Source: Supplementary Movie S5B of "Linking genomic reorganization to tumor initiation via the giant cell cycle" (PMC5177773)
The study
The authors treat human ovarian cancer cell lines overnight with paclitaxel (500 nM), a drug that disables the mitotic spindle, return them to regular medium, and follow single surviving cells, including large polyploid giant cancer cells, by live fluorescence imaging.

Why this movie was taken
It follows a giant cell described as having one nucleus, in Hey cells after paclitaxel; the matching figure panel was recorded from day 7. The cells carry histone H2B fused to a red protein (mCherry, called RFP in the supplement), marking chromatin, and α-tubulin-GFP. This single-panel version shows only the red channel; the companion movie S5A includes the green tubulin, so cell outlines and spindles are not visible here. The companion is listed as 10.5 h at 10 min intervals; no clock is printed, and this file has only about 11 distinct images in 64 frames, so the real step between images is uncertain. Scale bar 50 µm. No label marks which nucleus is the one followed.

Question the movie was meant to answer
What happens over time to the chromatin and nucleus of a mononucleated giant cell after paclitaxel?

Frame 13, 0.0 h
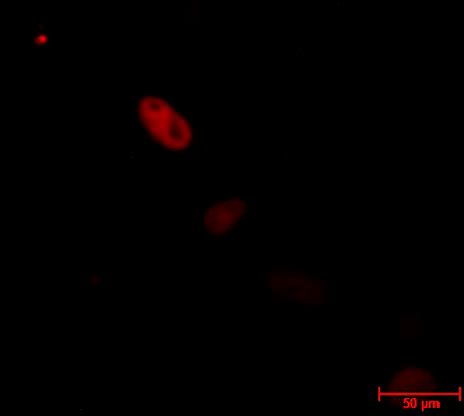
These are Hey ovarian cancer cells about a week after a paclitaxel pulse, seen only through H2B-mCherry, which is built into nucleosomes and so reports where the chromatin is and how tightly it is packed. Normally a cell copies its DNA once, condenses it, and a bipolar spindle parts the sister chromatids into two nuclei. Paclitaxel over-stabilises microtubules and spoils that spindle. In other work, arrested cells either die or slip back into interphase undivided (PMC6274067), and survivors can re-replicate their DNA and become polyploid giants. The movie asks what such a single nucleus does next: stay in interphase, enter mitosis, bud or fragment, or die.

For now the chromatin is in interphase. The brightest nucleus is roughly 40 µm long and about half as wide, and holds nearly five times the total H2B signal of its nearest neighbour, which suggests polyploidy, though H2B brightness also depends on expression and focus. In the companion tubulin recording it lies in a long, tubulin-bright cell, so it is probably the one followed. Its chromatin is decondensed within a smooth outline, with no chromosome arms or metaphase plate. Two chromatin-poor holes are probably large nucleoli, although nuclear folds could look similar. The neighbouring nuclei are dimmer but also uncondensed. A compact, intense body a few micrometres across, away from them, is probably pyknotic chromatin from a dead cell.

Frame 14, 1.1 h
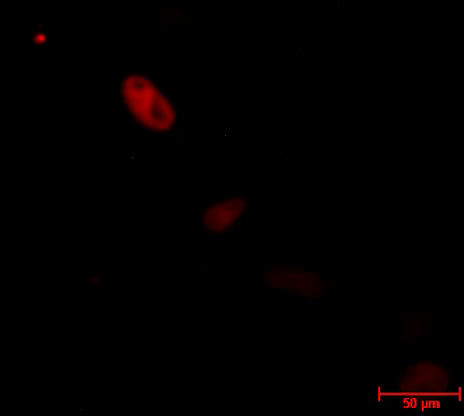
The giant nucleus stays in interphase and is carried about 16 µm, roughly along its own long axis. The compact chromatin body nearby and the closest dim nucleus hardly move, which rules out stage drift. Another nucleus farther away also shifts several micrometres, so motility is not unique to this cell. The companion tubulin recording matches these images one for one and puts them about ten minutes apart, so the hour labels overstate elapsed time about sixfold and the nucleus moves at roughly 1.6 µm per minute, fast for an adherent cell. It also shows the cell's trailing tip staying near its place while the nucleus advances, so the rear process lengthens behind it. The nucleus is therefore moving forward within a stretching cell, whether or not the front crawls as well. In migrating cells generally, actin cables pull on the nucleus through LINC complexes in its envelope (PMC8043254), and microtubules can also move it.

The H2B-marked chromatin remains decondensed, with no chromosome arms or plate. Both chromatin-poor holes keep their relative places, so they are stable structures, which fits nucleoli but does not exclude folds. The slight waist on one flank has smoothed, probably from mechanical reshaping or rotation, giving no sign of the nucleus pinching in two.

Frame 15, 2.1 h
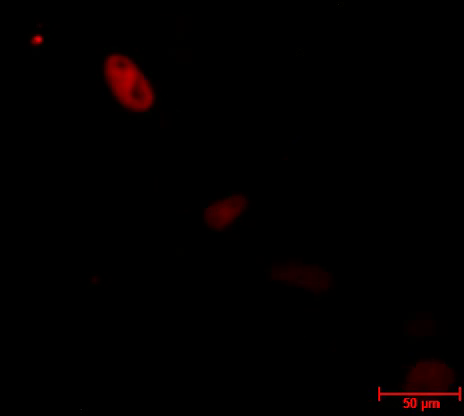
The giant cell stays in interphase and its nucleus keeps advancing: it travels about 17 µm, a step close to the last one and again roughly along its long axis, with the end holding the smaller chromatin-poor hole in front. The other nuclei shift only about 2 to 5 µm and in different directions, so this is the cell's own movement. The companion tubulin recording again shows the trailing tip nearly still, with the distance from nucleus to tip growing from about 90 to 100 µm. The cell body is probably being drawn forward while its rear stays anchored, a common arrangement in elongated migrating cells; the front lies near or beyond the field's edge, so I cannot say how far it advances. In polarised cells generally, actin cables over the nucleus help position it, which would fit its alignment with the path; the slight turn of its axis may reflect a small change in heading.

The chromatin itself shows no progress toward mitosis. H2B remains diffuse, both holes persist in the same arrangement, and the outline is smooth, without a bud or cleft. Sustained travel also fits interphase, since cells usually round up and stop crawling to divide.

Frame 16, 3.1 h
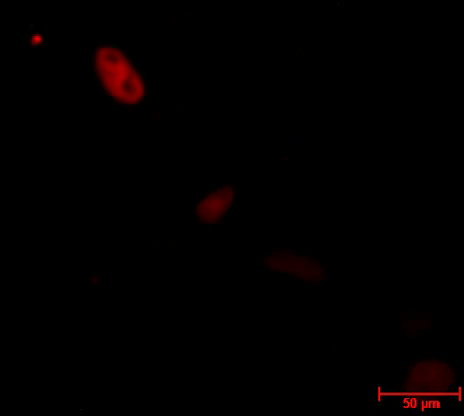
The giant cell remains in interphase and its nucleus keeps advancing, but has slowed: it moves about 7 µm, less than half the previous step, along the same heading. The two nearest dim nuclei now travel a similar distance in broadly the same direction, while the compact chromatin body and the most distant nucleus stay put, so this is not stage drift. These cells may be mechanically coupled or following a shared cue. The companion tubulin recording makes contact plausible: the giant cell's trailing process, now drawn out about 110 µm behind the nucleus and thin, runs across the middle nucleus, while its tip has still hardly moved. The middle nucleus also becomes narrower and turns slightly, as expected if the cytoskeleton is pulling on it.

Inside the giant nucleus, the rear chromatin-poor hole becomes rounder and loses its slit-like extension. Probably a nucleolus sits there and an adjoining fold has relaxed, although a small tilt or focus change could do the same. The persistence of both holes argues against mitotic entry, when nucleoli normally disassemble (PMC3347620); H2B stays diffuse, and the envelope outline shows no bud or cleft.

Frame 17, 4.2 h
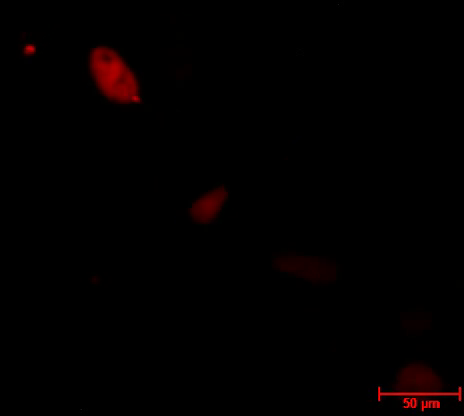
The giant cell stays in interphase and its travel has nearly stopped: the nucleus shifts about 3 µm, no longer clearly along its axis. Neighbouring nuclei move in different directions, so this is not simple stage drift.

The new event is at the nucleus's rear end, where a compact, H2B-bright body about 4 µm across now touches the outline. It could be a bud or micronucleus, or chromatin of another cell, living or dead, lying against or over the nucleus; a very faint speck lay behind it before. It is brighter than the nuclear end beside it, whereas interphase blebs usually hold thinner DNA than their nucleus and micronuclei are often denser (PMC11883270). Total H2B within the joined outline rises about 6%, after staying within about 1% over the earlier images. Chromatin merely pushed out of the giant should leave that total unchanged, so some of this signal has probably come from elsewhere or from another focal depth. No neck is resolved, so budding is unproven.

The rear chromatin-poor hole has largely filled in, leaving a small dark slit, while the front hole is as dark as before. A change confined to the rear fits local deformation or overlying chromatin better than tilt of the whole nucleus. It does not signal mitosis, since nothing has condensed.

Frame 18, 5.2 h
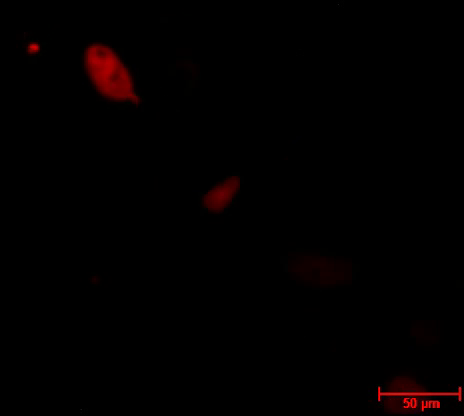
The giant nucleus stays in interphase but now trails a short chromatin tail from its rear end, where the compact body sat. H2B runs without a visible gap from the nucleus into a narrow stalk about 6 µm long. This makes a nuclear protrusion possible, but material lying over or against the nucleus would look just as continuous at this resolution.

The nucleus moves only about 3 µm forward while the tail's tip stays nearly where the body was, as if the rear were tethered. The companion tubulin recording shows the cell's long trailing process now withdrawing by roughly 20 µm, so the rear cytoplasm is collapsing toward the nucleus just as the stalk appears. That could deform a weak part of the envelope; nuclei formed by mitotic slippage are softer and more easily deformed by microtubules (PMC13672370). The body's former brightness is gone while total H2B in the joined outline is unchanged, so its chromatin may have spread along the stalk or moved in focus. The tip remains attached, and no fragment has separated.

The rear chromatin-poor hole stays mostly filled while the front one is unaffected, so the change there has lasted as long as the rear attachment. The middle nucleus moves about 10 µm toward its narrow end, so its cell is probably crawling too.

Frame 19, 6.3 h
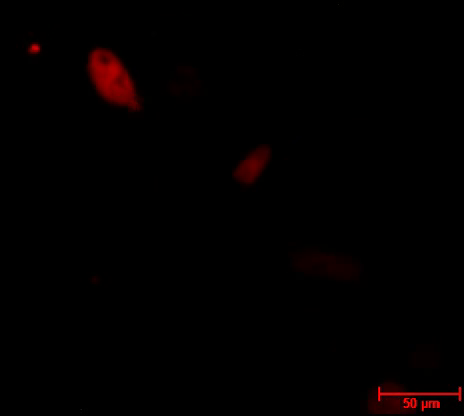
The giant nucleus remains in interphase and keeps its rear chromatin protrusion, but its travel has reversed: it shifts about 3 µm back toward the tail while the compact body ahead of it stays put. The tail tip moves back by a similar or greater distance, which weakens my idea of a fixed tether stretched by forward movement. In the companion tubulin recording the cell's trailing process keeps shortening, by another dozen micrometres or so, and the cell broadens behind the nucleus. Recoil of the rear, or a change in polarity, therefore probably explains the reversal.

The narrow stalk has become a broader, blunter knob merging with a tapered nuclear end. Chromatin or envelope may have spread into the neck, though rotation or overlapping material could look similar. No fragment has separated, so budding remains unproven. H2B is still uncondensed; the front chromatin-poor hole persists and the rear one remains largely filled, reduced to a faint slit.

The middle nucleus moves about 27 µm toward its narrow end, far faster than before, as the giant's process withdraws from beside it. It leaves no H2B-positive tail behind. Rapid movement alone therefore need not draw out chromatin.

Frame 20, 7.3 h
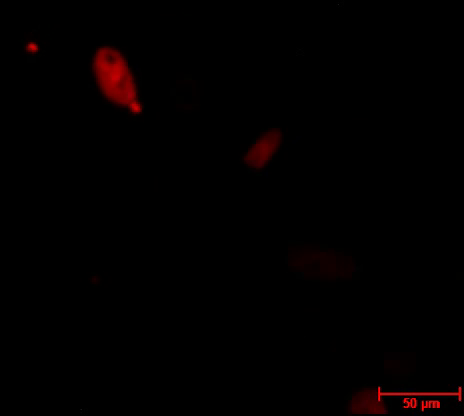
The giant nucleus stays in interphase, and its rear protrusion now resolves into a compact, H2B-bright body about 5 µm across, joined or pressed to the tapered end at a slight constriction. This resembles the body seen at 4.2 h, so its dimness in between was probably a change of focus or tilt. That weakens my suggestion that its chromatin had spread into the neck.

Several readings remain. A micronucleus, perhaps holding missegregated chromosomes, could be this dense, whereas an interphase bleb is usually sparser than its nucleus. Adhering dead-cell chromatin would look much like the separate compact body nearby. Or part of another cell's nucleus may be coming into view. Total H2B in the joined outline is now about 10% above its level before the body appeared, again more than chromatin pushed out of the giant should give. The companion tubulin recording places the body within the giant cell's outline, but cannot tell inside from above or below. Nothing has separated.

The giant nucleus moves only about 2–3 µm and its long axis turns slightly. Its front chromatin-poor hole persists and the rear one is still largely filled. The middle nucleus continues about 12 µm toward its narrow end, slower than before, without a tail.

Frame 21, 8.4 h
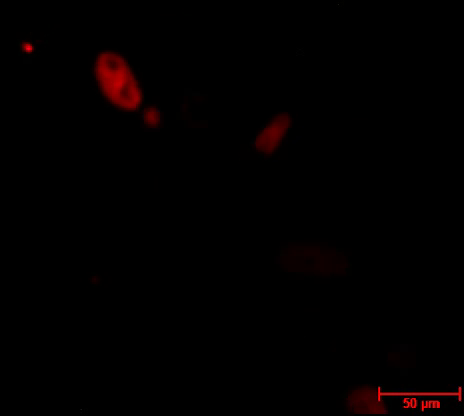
The giant nucleus and its rear chromatin body have come apart: H2B no longer bridges them, leaving a narrow dark gap. The body travels about 12 µm outward while the nucleus shifts only about 3 µm in broadly the same direction, so the body moves away rather than being left behind. The nuclear end is now rounded, without a tail.

The separated body is dimmer at its peak and roughly 8 by 10 µm, about twice its former width. If it was a micronucleus, its chromatin may have decondensed and swollen inside its own envelope; defocus could also spread and dim it. The amounts matter more. The body holds about 8% as much H2B as the giant, yet the giant, now measured alone, has lost none compared with before the body appeared. That argues against chromatin having been pinched off from it and favours another nucleus lying against it or entering focus, or debris. The companion tubulin recording places the body within the outline of the giant's cytoplasm, where it makes no clear dark shadow as the giant nucleus does, though so small a body might not.

The parent nucleus stays in interphase, with no condensed chromosomes. Its rear chromatin-poor hole is reopening just as the body leaves, so its filling probably went with the body's contact rather than with whole-nucleus tilt. The middle nucleus advances about 11 µm, still without a tail.

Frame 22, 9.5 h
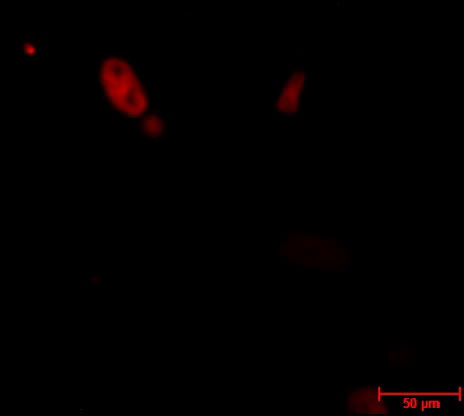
The detached chromatin body keeps its distance from the giant nucleus instead of drifting off: both move about 5 µm in broadly the same direction, with their centres still roughly 30 µm apart and only a narrow dark gap between them. The companion tubulin recording shows why they may move together, since the body still lies within the outline of the giant's cytoplasm, whether inside it or above or below. The separation at 8.4 h has not continued, and nothing here shows a daughter cell leaving.

The body widens a little, to roughly 9 by 11 µm, and its peak dims slightly, but its total H2B rises by about a quarter in this one step. Swelling of a fixed amount of chromatin would not add signal, and ten minutes is too short for replication or histone synthesis to do so. More of an existing nucleus is therefore probably coming into the focal plane or out from under the giant. The giant itself loses no H2B as the body gains it.

The giant nucleus stays in interphase, with both chromatin-poor holes and a rounded rear end, so it shows no obvious damage or mitotic entry after the separation. The middle nucleus speeds up again, travelling about 27 µm toward its narrow end, so its fast movement comes in bursts.

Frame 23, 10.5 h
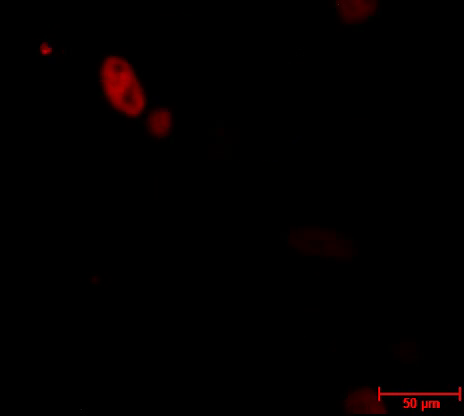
The detached chromatin body now looks like a small interphase nucleus beside the giant one. It widens to roughly 12 by 15 µm at an unchanged peak brightness, so its total H2B rises by about 60% in this single step, to around three-quarters of the middle nucleus's usual signal and 17% of the giant's. Ten minutes is far too short to replicate DNA or make and import that much histone. The giant's own H2B is unchanged, although supplying this body should have cost it about a sixth. Another cell's nucleus rising into focus, or emerging from above or below the giant, explains this better than a maturing bud.

The body moves about 5 µm while the giant nucleus barely shifts, slightly widening the gap; in the companion tubulin recording it still lies within the giant's outline. The giant nucleus ends in interphase with both chromatin-poor holes. No image shows condensed chromosomes, and at this spacing a mitosis of ordinary length, about an hour in untreated Hey cells here, would have been caught. Amitotic budding is therefore unproven and poorly supported by the amounts of chromatin.

The middle nucleus has left its place; the one at the field's edge may be it, but would have travelled about 65 µm. The compact body shifts about 10 µm and looks more irregular, as loose dead-cell chromatin might.

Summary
H2B-mCherry reports chromatin packing and position, while the spindle, envelope and cell boundaries are unseen except in the companion tubulin recording. That recording matches this one image for image at 10 min steps, so the interval labelled 0 to 10.5 h really lasts about 1.7 h. The giant nucleus, about 40 µm long, kept decondensed chromatin throughout and never showed a metaphase plate. It travelled about 40 µm by the 3.1 h label, stretching a trailing process behind it, then nearly stopped and backed up slightly as that process withdrew. A compact chromatin body appeared at its rear end at 4.2 h and looked like a short stalk at 5.2 h, a blunt knob at 6.3 h and a constricted body at 7.3 h. By 8.4 h a dark gap separated the two. The body then widened from about 5 µm at 7.3 h to 12 by 15 µm at 10.5 h, ending as a small interphase-like nucleus. The rear chromatin-poor hole filled while the body was attached and reopened after it left. Total H2B in the giant did not fall. The images look like budding, but the amounts of chromatin fit another nucleus emerging beside the giant better.

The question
The movie answers partly. The giant nucleus stays in interphase, neither fragmenting wholesale nor dying, and ten-minute sampling leaves no room for an unseen mitosis of ordinary length. Whether it sheds chromatin is doubtful. The authors' supplement reads this as a bud from the giant nucleus that matures into a dividing cell. Continuity is suggested mainly at 5.2 h, and the body does lie within the giant's tubulin outline. Against budding, the body's H2B rises from about 8% to 17% of the giant's in two steps, while the giant's own total stays within about 2–3% of its starting level; a bud should have cost it about a sixth. Later images of the same recording show the body outside the giant in surroundings poor in tubulin-GFP. A nucleus that is probably the same one, though the track is less sure where other chromatin overlaps it, then divides on a bipolar spindle. Its H2B total was shared almost equally and nearly conserved in that division, so the measure can detect real partition. A daughter of the giant is not excluded, since focus can change signal, but a separate low-tubulin cell passing over or under it is the simpler reading.

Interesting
1. The body's H2B doubled from 8.4 to 10.5 h, about 20 minutes, at nearly unchanged peak brightness. That is too fast for replication or histone synthesis, so more of an existing nucleus probably came into view. I am confident in the rise and fairly confident that the giant lost nothing. Confocal stacks with summed H2B, a membrane marker and differently coloured H2B in mixed cells would settle the origin.

2. The giant nucleus slowed at 3.1 to 4.2 h, then reversed at 6.3 h while the companion shows its trailing process recoiling, just when the rear body appeared. Rear retraction may pull on the nucleus or carry another cell against it, or the timing may be coincidence. I am confident in the slowing and recoil, not in a link to the body. Imaging actin and lamin A/C while inhibiting myosin II or disrupting LINC complexes, across many giants, would test it.

3. The middle nucleus moved in bursts of up to about 27 µm in ten minutes, narrow end leading, without shedding visible chromatin. The first burst began as the giant's process withdrew from beside it, so release from contact may have freed it. I am fairly sure of the movement up to 9.5 h; its later identity is uncertain. Tracking with a membrane marker and measuring DNA content would test whether motility depends on contact or ploidy.

